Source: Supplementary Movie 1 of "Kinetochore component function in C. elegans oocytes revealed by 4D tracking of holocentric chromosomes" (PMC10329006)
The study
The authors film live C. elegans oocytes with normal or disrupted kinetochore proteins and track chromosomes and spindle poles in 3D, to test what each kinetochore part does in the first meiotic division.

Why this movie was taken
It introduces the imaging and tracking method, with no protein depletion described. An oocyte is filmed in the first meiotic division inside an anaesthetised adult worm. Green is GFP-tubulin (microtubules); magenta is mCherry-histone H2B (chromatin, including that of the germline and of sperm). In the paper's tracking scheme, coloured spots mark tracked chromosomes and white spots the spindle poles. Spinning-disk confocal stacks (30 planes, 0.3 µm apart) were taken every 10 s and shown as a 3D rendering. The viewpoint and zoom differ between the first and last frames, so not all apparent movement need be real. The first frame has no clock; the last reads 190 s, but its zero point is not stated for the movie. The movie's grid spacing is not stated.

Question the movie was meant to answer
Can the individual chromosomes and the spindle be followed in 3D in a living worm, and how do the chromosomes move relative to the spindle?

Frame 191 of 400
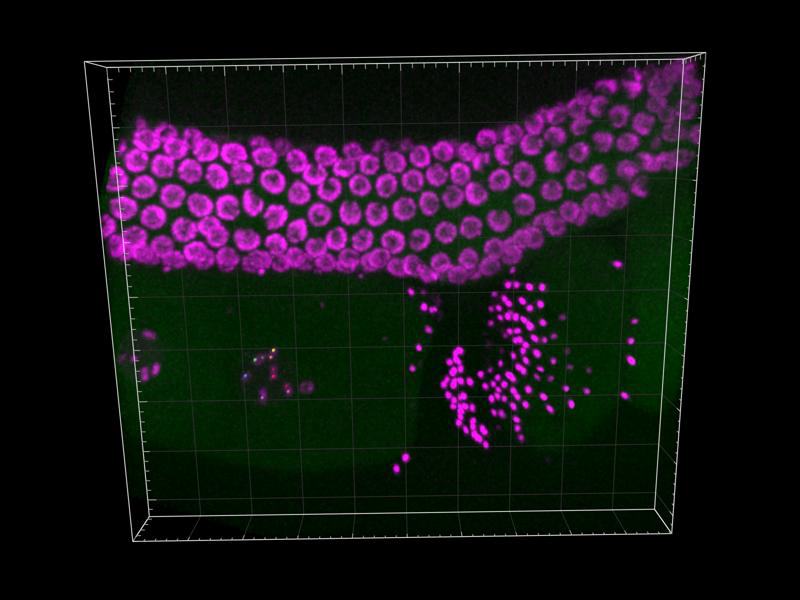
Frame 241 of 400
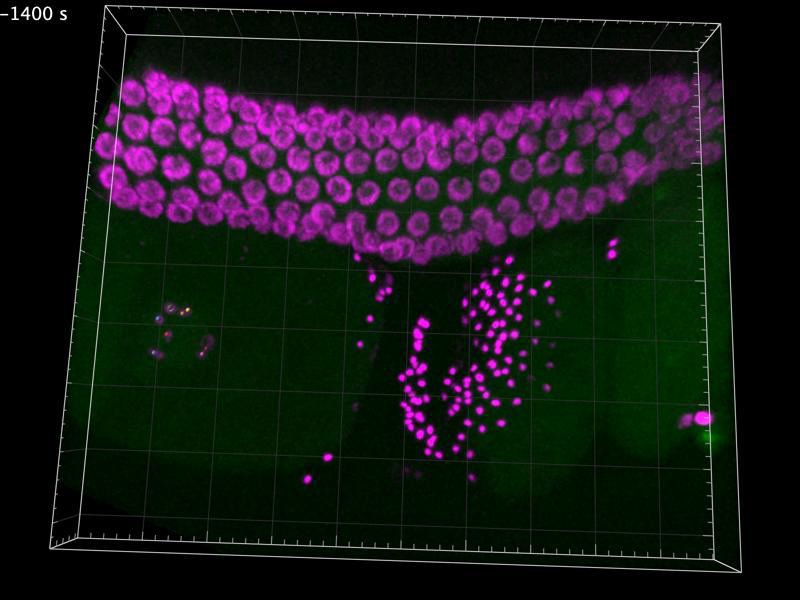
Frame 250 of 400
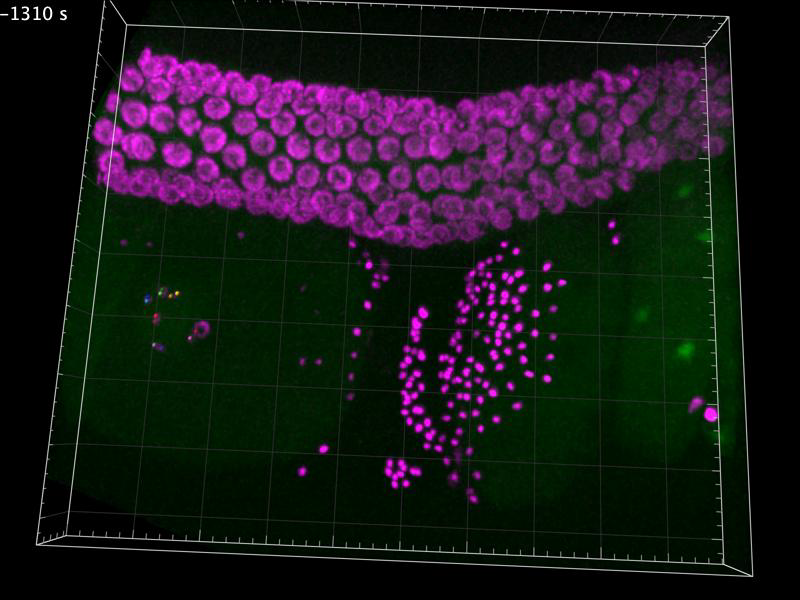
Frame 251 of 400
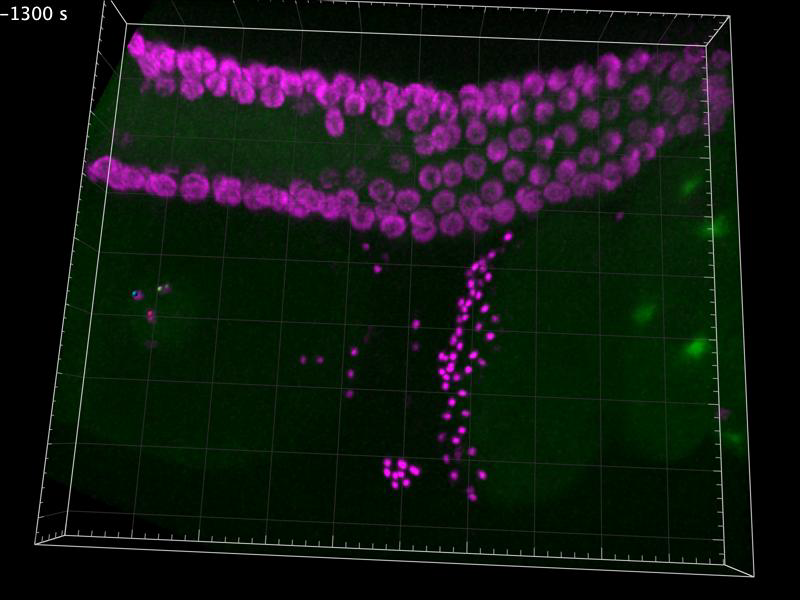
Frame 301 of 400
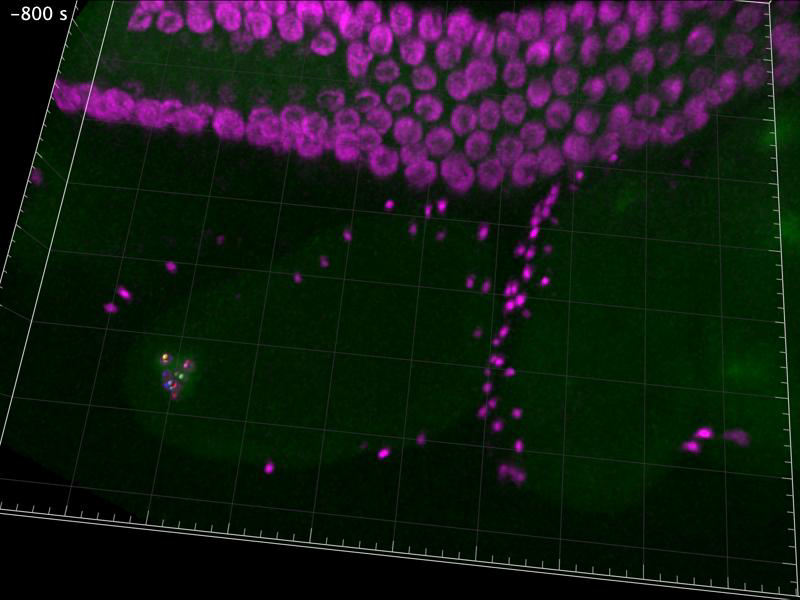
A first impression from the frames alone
Bivalents seem to keep their neighbours from the intact-looking nucleus through to the anaphase rows. Seen in frames: the yellow-, green- and blue-spotted bodies run in that order along one side of the loose group before the clock starts (frame 191). They keep that order at about -1750, -1640 and -1310 s (frames 206, 217, 250). The same order appears in the forming spindle at -480 s, in the turned spindle at -160 to 10 s, and down the outer anaphase set at 70 and 190 s. Established: the nuclear envelope opens, the chromosomes cluster and the spindle rotates in this period, and any of these could mix neighbours. Inference: the positions of bivalents in the diakinesis nucleus may be carried into the spindle, so early microtubules compact the group without shuffling it, and each bivalent may keep its own lateral channel. The notes describe the bivalents as rearranging but do not test their order. The views are projections, spots are small early on, and only part of the set can be followed by eye.

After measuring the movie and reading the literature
Chromosome neighbours are not shown to persist
In one filmed worm egg cell the six chromosome pairs do not keep their overall arrangement from nucleus to spindle as the coloured marks show it, although one neighbouring pair stays together, and two marks may have been exchanged when the image jumped.

In diakinesis the six bivalents of a worm oocyte lie apart in a large nucleus; half an hour later they sit side by side in a small spindle. The first reader proposed that they keep their neighbours, because yellow, green and blue marks lie in that order at start and end. The decisive tests, raw 3D tracks, more oocytes and perturbed oocytes, cannot be run here, so everything below rests on one oocyte.

The stages the reader sampled are described correctly: green is the middle body in 27 of 34 measured frames. But in all 7 frames measured from -1270 to -890 s yellow is in the middle. One part does persist: yellow's nearest neighbour is green in 26 of 34 frames and 11 of 12 late ones. That counts against my reading, though the pair was picked afterwards and distances are projected.

The wider set is not kept. Only 2 of the 5 closest pairs in the nucleus are among the 5 closest late, about what chance gives, and distances early and late correlate weakly (rho 0.27, p=0.16). The first 199 frames rotate around one time and yield the nuclear arrangement in 3D. Allowing any rotation and shrinkage, it fits later views until -1310 s, then fails: p=0.16 at -1270, 0.31 at -1070, 0.57 at -800 and 0.51 at -250 s. A borderline fit remains at -400 s (p=0.065), where distances alone correlate (p=0.015). Simulated kept arrangements with moderate wandering are detected in 97.5% of views.

Colour identity is also doubtful. At -1300 s the volume jumps; yellow disappears for three frames and returns beyond green, and the round and elongated bodies appear to trade colours. Exchanging the labels improves the fit at -1270 and -1210 s, not at -1170 s, and does not restore it later. I infer a label exchange as likely, not proven. With it, green is the middle in only 18 of 34 frames, so neither labelling gives a steady order.

Late stability is better supported: Fig. 1d shows it in one oocyte at 5 of 5 times, and Movie 2 at 3 of 5, missing significance at -40 and 0 s. No other movie or figure opened reaches the nuclear stage.

Seen: loss of the overall arrangement as labelled, one close pair kept, one tracking gap. Untested: whether the loss is biological remixing or label error, and any role of microtubules or channels. Inheritance of neighbours across the whole set is not supported.

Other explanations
1. All six bivalents keep their neighbours throughout. For: order right in 27 of 34 frames; Y-G close throughout. Against: 3 of 5 closest pairs part; fit lost with labels as shown or with one Y/G exchange. Likelihood 0.07.
2. Partial retention: Y-G, and perhaps R-P, travel together while the rest remix. For: ranks 1 and 4 of 15 late. Against: pair noticed after the fact, projected distances, rho for the set p=0.16; two of five kept is near the chance level of 5 x 5/15 = 1.7 (inference). Likelihood 0.3, overlapping with 3.
3. Real remixing between envelope breakdown and bipolarity, then late stability. For: fit lost by -1070 to -800 s even with Y and G exchanged; late stability in Fig. 1d. Against: fast movements at frames 280-290 could hide further label errors; Movie 2 weakens near anaphase. Likelihood 0.45 as the main cause of the loss.
4. Mostly label errors. For: one probable exchange (likelihood about 0.65, inferred from shape, place and fit). Against: that exchange does not restore the arrangement, and worsens most later fits. Likelihood 0.35 as the main cause.
5. Viewpoint or whole-group rotation only. Against: the fit allows both. Likelihood 0.1.

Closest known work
Nearest opened: PMC10329006 (source, passages and figures): same tracks, late stability visible in Fig. 1d; no nuclear-to-spindle comparison. PMC4481507 (passages): six lateral channels, one per separating pair, in C. elegans oocyte anaphase; same channel idea, shown in fixed spindles, in the passages read not traced back to the nucleus. PMC7328010 (passages): in utero filming of cage, multipolar and bipolar stages; no chromosome identity in the passages read. PMC11423871 (passages): lateral spacing of chromosomes in mouse oocyte spindles; spacing, not inherited neighbours. Search abstracts only: PMC10014578 and PMC6080919, actin gathers chromosomes after envelope breakdown in mammalian and starfish oocytes. My searches found no test of neighbour retention in worm oocytes. Left as new: nothing established; only a question and a caution about colour identity in this movie.

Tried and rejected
Automatic finding of Movie 1 spots failed, so positions were read by eye. Nearest-neighbour lists for all bodies change from frame to frame in 2D; only the Y-G count is reported, because it goes against my reading. Fig. 1d as a late 3D reference for the same oocyte was rejected (best p=0.075). Correlation of 2D distances with frame 356 rises above p<0.05 only from -460 to -40 s and not at +10 s (p=0.174), and includes the frame itself, so it is weak support for locking. Deciding by depth which bivalent left the volume at frame 251 was inconclusive, and best-permutation searches are uninformative because many labels fit six points in one view. Green haze rises gradually from about -1520 s, so no link between microtubules and loss of order can be made.

